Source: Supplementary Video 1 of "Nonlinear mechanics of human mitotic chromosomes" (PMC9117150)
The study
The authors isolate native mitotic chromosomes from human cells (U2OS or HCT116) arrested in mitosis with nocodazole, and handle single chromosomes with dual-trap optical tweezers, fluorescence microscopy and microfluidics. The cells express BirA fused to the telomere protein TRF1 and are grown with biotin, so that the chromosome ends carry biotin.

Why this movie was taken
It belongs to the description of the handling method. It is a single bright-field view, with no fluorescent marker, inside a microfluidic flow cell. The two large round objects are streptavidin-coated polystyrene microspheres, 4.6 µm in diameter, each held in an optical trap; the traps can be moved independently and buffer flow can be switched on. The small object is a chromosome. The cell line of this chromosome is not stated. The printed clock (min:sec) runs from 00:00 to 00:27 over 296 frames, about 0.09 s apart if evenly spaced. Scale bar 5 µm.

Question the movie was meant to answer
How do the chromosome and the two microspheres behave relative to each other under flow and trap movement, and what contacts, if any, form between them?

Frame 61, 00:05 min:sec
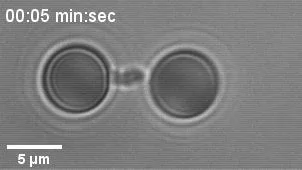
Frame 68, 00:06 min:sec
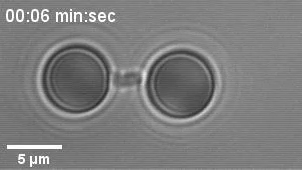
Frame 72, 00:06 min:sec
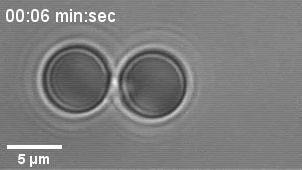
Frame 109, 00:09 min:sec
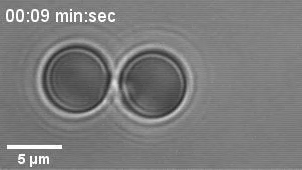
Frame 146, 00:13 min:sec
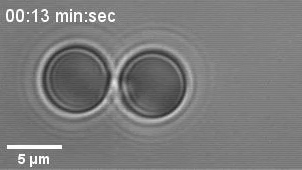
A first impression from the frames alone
The chromosome carries load at a shorter spacing than the one it bridged apparently unloaded. Frames: when the tip first seems to meet the second microsphere (frame 68), the centres are about 9.4-9.5 µm apart by the scale bar and the first microsphere is undisplaced. During the pull (frame 204) they are only about 9.0 µm apart, yet the first microsphere has moved about 0.3 µm toward the second. Inference: the load-bearing path is shorter than the tip-to-bead length present before pressing. Pressing may have bound chromatin partway along an arm, bound several sites, wrapped the end around the bead, or left the body folded or compacted. Telomeric biotin was meant to define the gripped length, so this bears on what length is actually being stretched.

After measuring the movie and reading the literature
Chromosome pulls at shorter spacing than before pressing
In two of two movies that show it, a human chromosome pressed between two beads later carried load at a bead spacing about half a micrometre or more below the one at which its free end had seemed to reach the second bead, but whether part of its end lies along the bead or the first touch was only apparent is not settled.

What could not be tested comes first. There is no telomere label, force record or depth, and contact before pressing is not confirmed, so where the chromosome is gripped remains open.

What is seen holds in 2 of 2 chromosomes with a free end before pressing. In Video 1 the bead centres are 9.47 µm apart when the tip seems to reach the second bead, and the first bead rests in its trap. After pressing and pulling back they are 8.92-8.95 µm apart, yet the first bead is drawn about 0.28 µm toward the second. Nine of nine other step windows moved the first bead by 0.02 µm at most, so the shift is pull through the chromosome. In Video 4, an HCT116 chromosome, the tip nears the second bead at 114 px in a single frame; a 3 px load comes later at 106-108 px, and a pull more than three times stronger peaks at 110 px. Videos 2 and 3 are already tethered where viewed.

The interpretation is weaker. By the measured edges, a gap of 1-4 px in Video 1 and about 3 px in Video 4 may still have been open at the apparent touch, so part of the shortening may be a contact that had not happened. Compared with the free tip itself, the loaded bead edge is inside it by 2-5 px in Video 1 and about 4.5 px in Video 4 at the same load. That favours a few tenths of a micrometre of the end lying along the bead, an ordinary result of pressing a broad end on a sticky sphere. The low end is within optical blur, and at peak load in Video 4 only about 1 px remains. A waist I had used as a landmark sits at the same distance in both chromosomes and may be a bead ring, so compaction of the body is not excluded. Flow stretching is not excluded either: in Video 1 the load is slightly smaller than the common bead shift that may reflect flow. Bead rotation may add to it.

By the bar the bead's dark ring is 5.9 µm against the stated 4.6 µm; scaled to the bead the shortening is about 0.42 µm.

The paper does not report it. Fig. 1 and Extended Data Fig. 1 show attachment without measurement, and length is read from force curves after attachment. The nearest paper opened, PMC12246412, sets natural length after attachment and notes bead rotation. What is new is a two-chromosome comparison of free reach and loaded spacing, a practical caution about gripped length.

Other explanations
1. Apparent touch was not contact (about 0.5 that it supplies a substantial part; 0.25 that it is the main part). For: 1-4 px gap by the measured edges, no force at frame 68. Against as sole cause: loaded edge falls inside the free tip in both movies, though by little.
2. Flow stretched the free chromosome (about 0.25 as contributor, 0.1 as main cause). For: method flow-stretches; common bead shifts may be fading flow (inferred). Against: in Video 4 the 11 px load exceeds the common shift (about 8 px) and spacing is still below 114 px. Not excluded: in Video 1 the 3.0 px load is slightly below the common shift (about 3.6 px), and the same holds for Video 4 at 3 px. Chromosome drag was not measured.
3. Chromatin bound within an arm, or several sites (about 0.1). Not excluded; merges into overlap. Extended Data Fig. 1d (6% two-bead binding without BirA-TRF1, 88% with) speaks against frequent non-specific grip.
4. Body folded or compacted (about 0.1). The tether is stepped sideways, but a 6 px offset over about 30 px costs only about 0.6 px; with the waist dropped, compaction is not excluded.
5. Bead rotation or off-axis grip (about 0.3 as contributor). Trapped beads rotate; the deficit shrinks with load in Video 4, as rotation or stretch would give.
6. First trap moved, or cross-talk (under 0.05): 9 of 9 control windows.

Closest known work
Nearest: PMC12246412 (opened). Same two-bead tether; natural length L0 is set after attachment as the spacing where force rises; beads rotate to align; attachment 'biased' to telomeric ends; 2-5 µm filter. Left as new: a within-chromosome comparison of free reach and loaded spacing, in two chromosomes.
PMC13658011 (opened by keyword): no abnormal stretch moduli in bead-attached segments; stiffness, not lost length.
PMC9117150 (source, opened): method, no such measurement.
Other hits: titles and openings only, none on this.

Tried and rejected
Cross-talk or trap-1 motion: rejected by 9 of 9 control windows. Pushing at frames 238-270: rejected, both beads had shifted left together at 214-217. Waist as landmark: dropped, same position in another chromosome, possibly a bead ring. Spacing at 8.26 µm as a resting length: not used, the chromosome may be slack or buckled there. Repeated frames: near-identical pairs at 17, 268, 269, 294 only. First tracking of the second bead in Video 4 failed and was redone. Automatic tip edge in frames 54-59 failed by locking onto the bead. Tip under load is hidden by the bead ring. Absolute lengths not trusted: bar and bead size disagree.

